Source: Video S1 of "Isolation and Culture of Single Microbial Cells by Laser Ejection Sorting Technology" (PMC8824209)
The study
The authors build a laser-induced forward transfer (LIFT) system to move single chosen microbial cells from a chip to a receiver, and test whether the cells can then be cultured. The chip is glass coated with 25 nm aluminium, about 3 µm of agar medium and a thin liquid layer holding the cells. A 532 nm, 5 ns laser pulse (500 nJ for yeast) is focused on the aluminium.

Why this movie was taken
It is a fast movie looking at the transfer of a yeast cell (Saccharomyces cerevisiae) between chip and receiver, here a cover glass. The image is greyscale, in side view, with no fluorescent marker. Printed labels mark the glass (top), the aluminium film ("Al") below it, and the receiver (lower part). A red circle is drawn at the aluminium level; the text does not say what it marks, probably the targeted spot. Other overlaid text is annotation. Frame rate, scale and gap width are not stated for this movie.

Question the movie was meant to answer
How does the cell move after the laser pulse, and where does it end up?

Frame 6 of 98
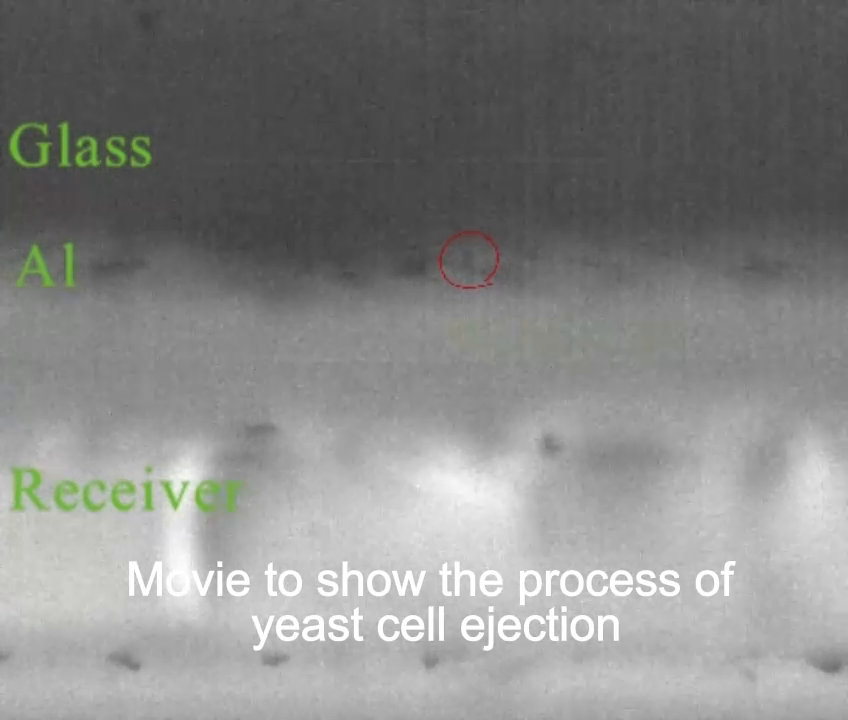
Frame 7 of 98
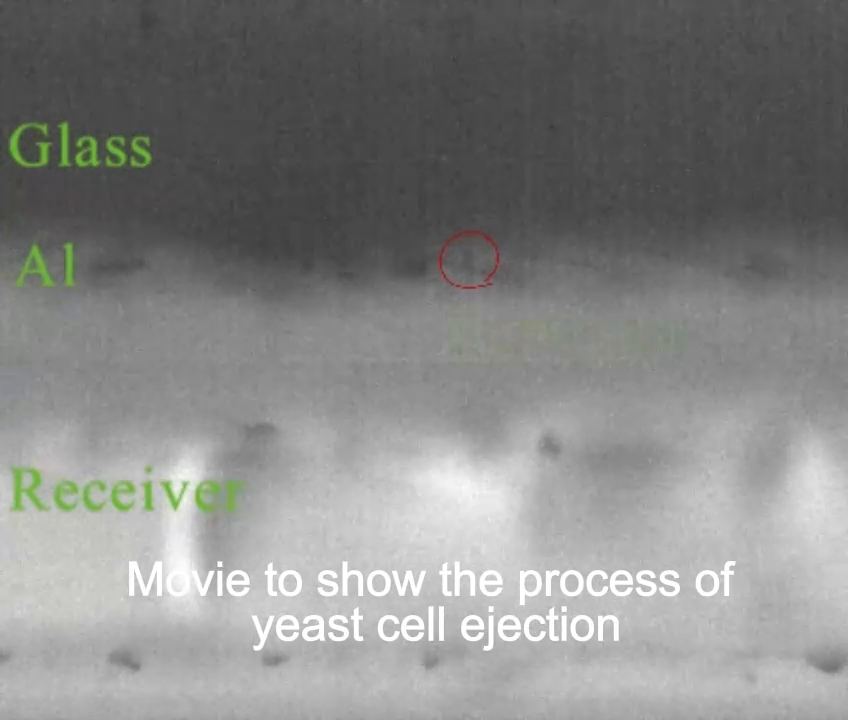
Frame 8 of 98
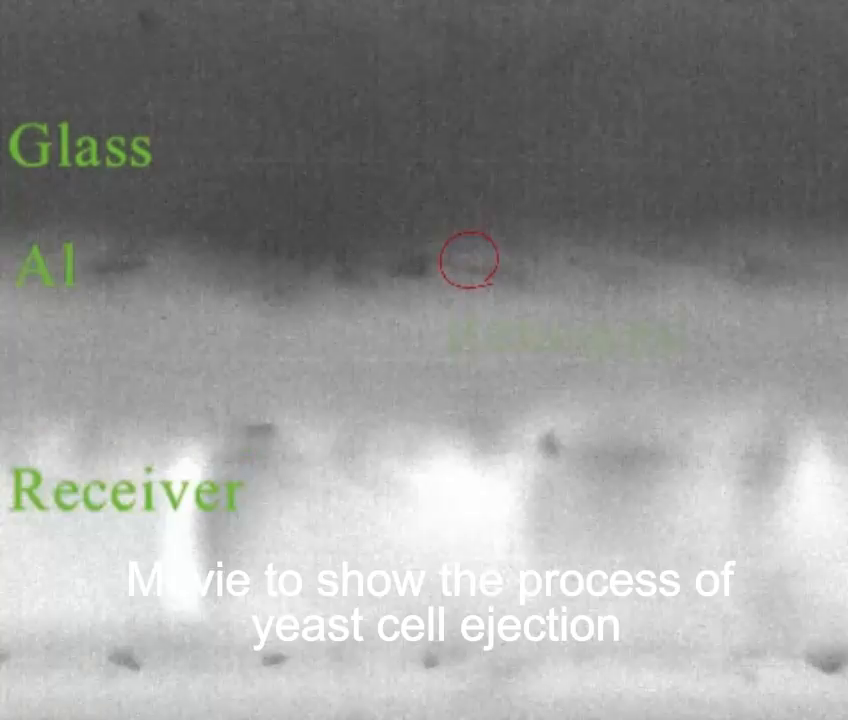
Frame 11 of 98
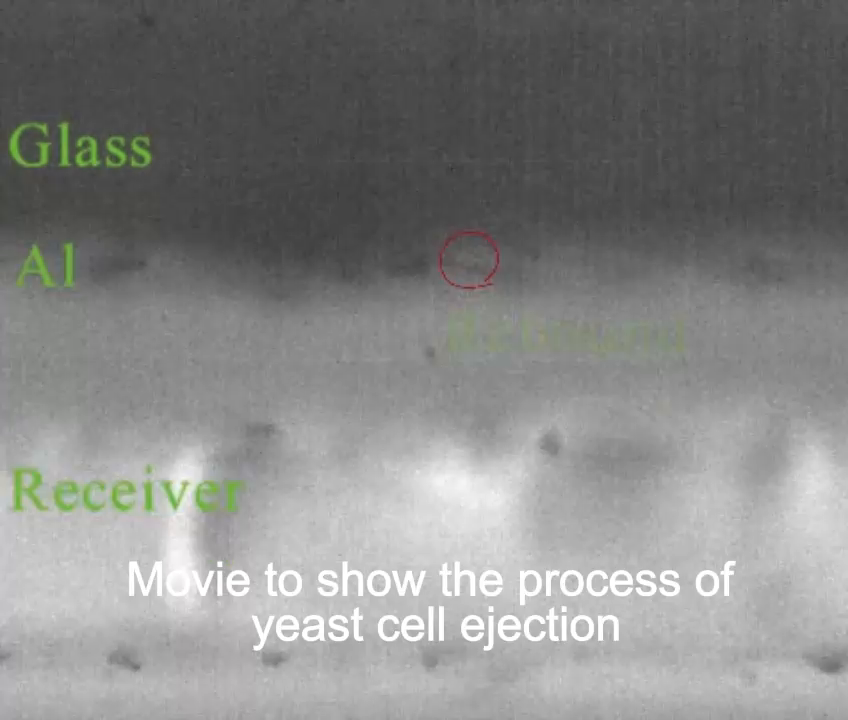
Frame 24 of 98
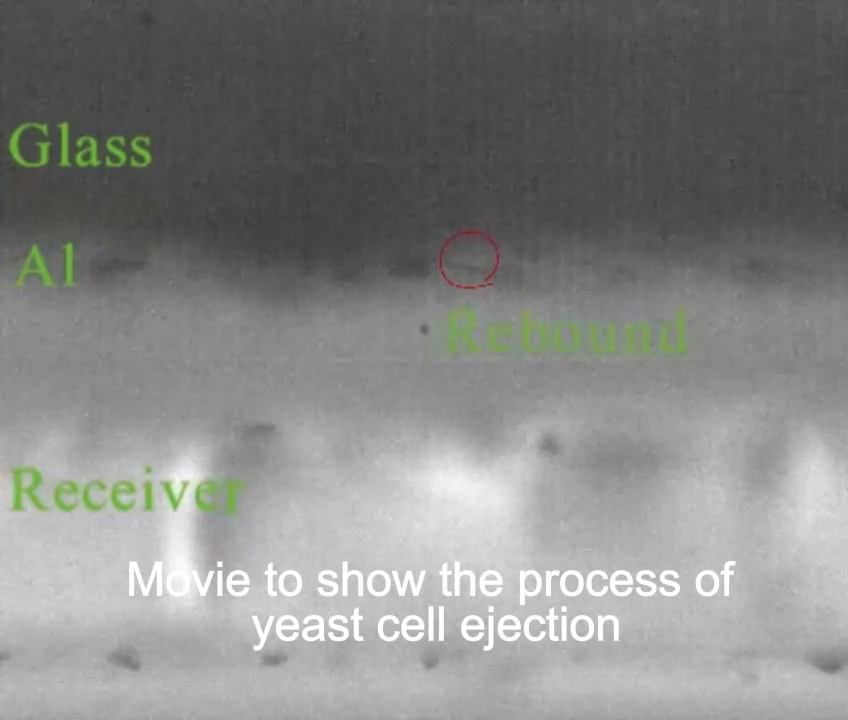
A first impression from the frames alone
The ejected cell or droplet apparently bounces off bare cover glass and climbs about two-thirds of the way back to the chip. Frames: the small dark spot at the circled site is lost between frames 7 and 8. A faint streak then appears above the receiver at frame 10, and a compact dark body climbs at frames 11 to 14 and stops beside the authors' label 'Rebound'. Inference: the cell left the chip, hit the receiver unseen, and was not captured at first contact. The outward path (circled site to the back-traced contact point) and the upward path lean the same way, as in a mirror-like bounce. A cell knocked up from the receiver would not need to share that lean. This matters because a transfer method assumes that arrival means capture.

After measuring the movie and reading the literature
A laser-launched yeast cell bounces off glass
In one filmed shot, a yeast cell fired by laser at a cover glass very probably bounced, rose about two-thirds of the way back up and then sank slowly, as the authors themselves report in their text, movie and Figure S9.

What cannot be shown comes first. Neither the outward flight nor the contact is seen, and a search for the flight was blind because it also missed the visible streak. There is one event, and the body carries no marker.

The observation itself is real. A dark spot at the circled site on the chip is present through frame 7 and gone for good from frame 8. A faint streak appears above the receiver in frame 10, then a compact body climbs through frames 11-14 and stops near y 329, beside the word 'Rebound'. From frame 11 the body is about ten times noise or more; frame 10 alone is weak. Frames 9 and 15 are copies made by the video conversion, so file frames 10-14 hold five distinct images.

The climb shrinks by a constant factor per frame, as a tiny sphere slows in still air. One exponential fits both coordinates, a constant deceleration does not, and no single point controls the result. Figure S9 prints 11,010 frames per second. If each distinct movie frame is one camera frame, the body is about 5 micrometres wide, the size of a yeast cell. Drag cannot separate a cell from a water droplet of equal size.

Carried backwards, the path meets the receiver less than one frame before frame 10. The body regained 63-71% of the gap. It then sank only a few pixels, unevenly, and almost stopped late, which plain settling does not explain. A particle knocked off the receiver was tested: nothing vanished near the contact point, although a body-like spot would have stood about 50 times above noise. A bounce is the best reading, at about 92%. The first reader's mirror-like lean is not evidence, because its contact point came from the rebound path itself. The interpretation is therefore only partly supported, although its main claim very probably holds. Why the cell was not held is untested.

The only other movie shows the opposite outcome: a cell reaches the receiver and stays. One rebound in two launches gives no rate.

None of this is a discovery. The paper says that the cell 'rebounded when touching the receiver (cover glass) and then fell back', lists it as a landing failure, and shows it in Figure S9. One small correction: panel b, captioned as the hit, shows the body already clear of the receiver, and by our track rising. Bounce is also a recognised loss in microbial air samplers. Only the drag analysis and the receiver check of this single event are added, hence the low score.

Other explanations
(1) A particle already on the receiver was knocked up: about 3%, lowered by a new test. Nothing vanished from the receiver near contact, although a body-like spot would have been detected at about 50 times noise. It survives only if the particle was hidden or blurred, or if the arriving cell replaced it in the same spot.
(2) The cell turned back in the air before contact, carried by an air vortex or bubble collapse: about 4%. Against: the path extrapolates back to receiver level and slows as free flight in still air. Not directly excluded, since contact is unseen.
(3) A cell-free microdroplet or agar fragment: about 1%, because a single dark target spot was lost. A water drop of about 5.2-5.5 micrometres would give the same decay, so drag cannot separate it from a cell; a much larger drop is excluded if the frame rate holds.
(4) Splice, compression or label artefact: below 1%. The copies are identified and the body persists in frames 11-98 at about ten times noise or more.
(5) The 'mirror-like lean' as evidence: rejected. The contact point is itself back-traced from the upward path. The outward lean would be only about 2-6 degrees (my arithmetic) against 12.5 degrees upward.

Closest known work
Nearest: PMC8824209 (source, text passages and figures opened): same event, same cell, same interpretation. Left as new: only the drag analysis of this one event and the check that nothing left the receiver.
PMC11039905 (opened, results section read): side-view filming of E. coli ejection over 170 micrometres in 250 microseconds; reports lateral offset by beam type, no rebound in the parts read.
PMC3584084 (opened at passages): particle bounce from agar impactor plates in microbe sampling, cut by about 66% with mineral oil. Same principle of arrival without capture; no single-cell track.
PMC8617988 (opened at passages): LIFT of cell-laden jets, splashing and satellites rather than bounce of one cell.
PMC5387118 (opened, no match for rebound, bounce or splash): cell viability on droplet impact.

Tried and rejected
Streak search for outward flight in frame 8: uninformative, since it missed the frame-10 control. Dark receiver patch in frames 8-10 as a landed cell: judged clipping. First scan of Video S2 at coordinates estimated from the figure missed the cell; differencing against frames 61-84 found it. Particle lost from the receiver: tested with injected controls, none found. Sinking as a scale bar: too uneven. Taken at face value, 0.144 px against a Stokes fall of 0.074-0.084 micrometres per frame implies about 0.57 micrometres per px and a rebound speed near 0.7-1 m/s, both rough.

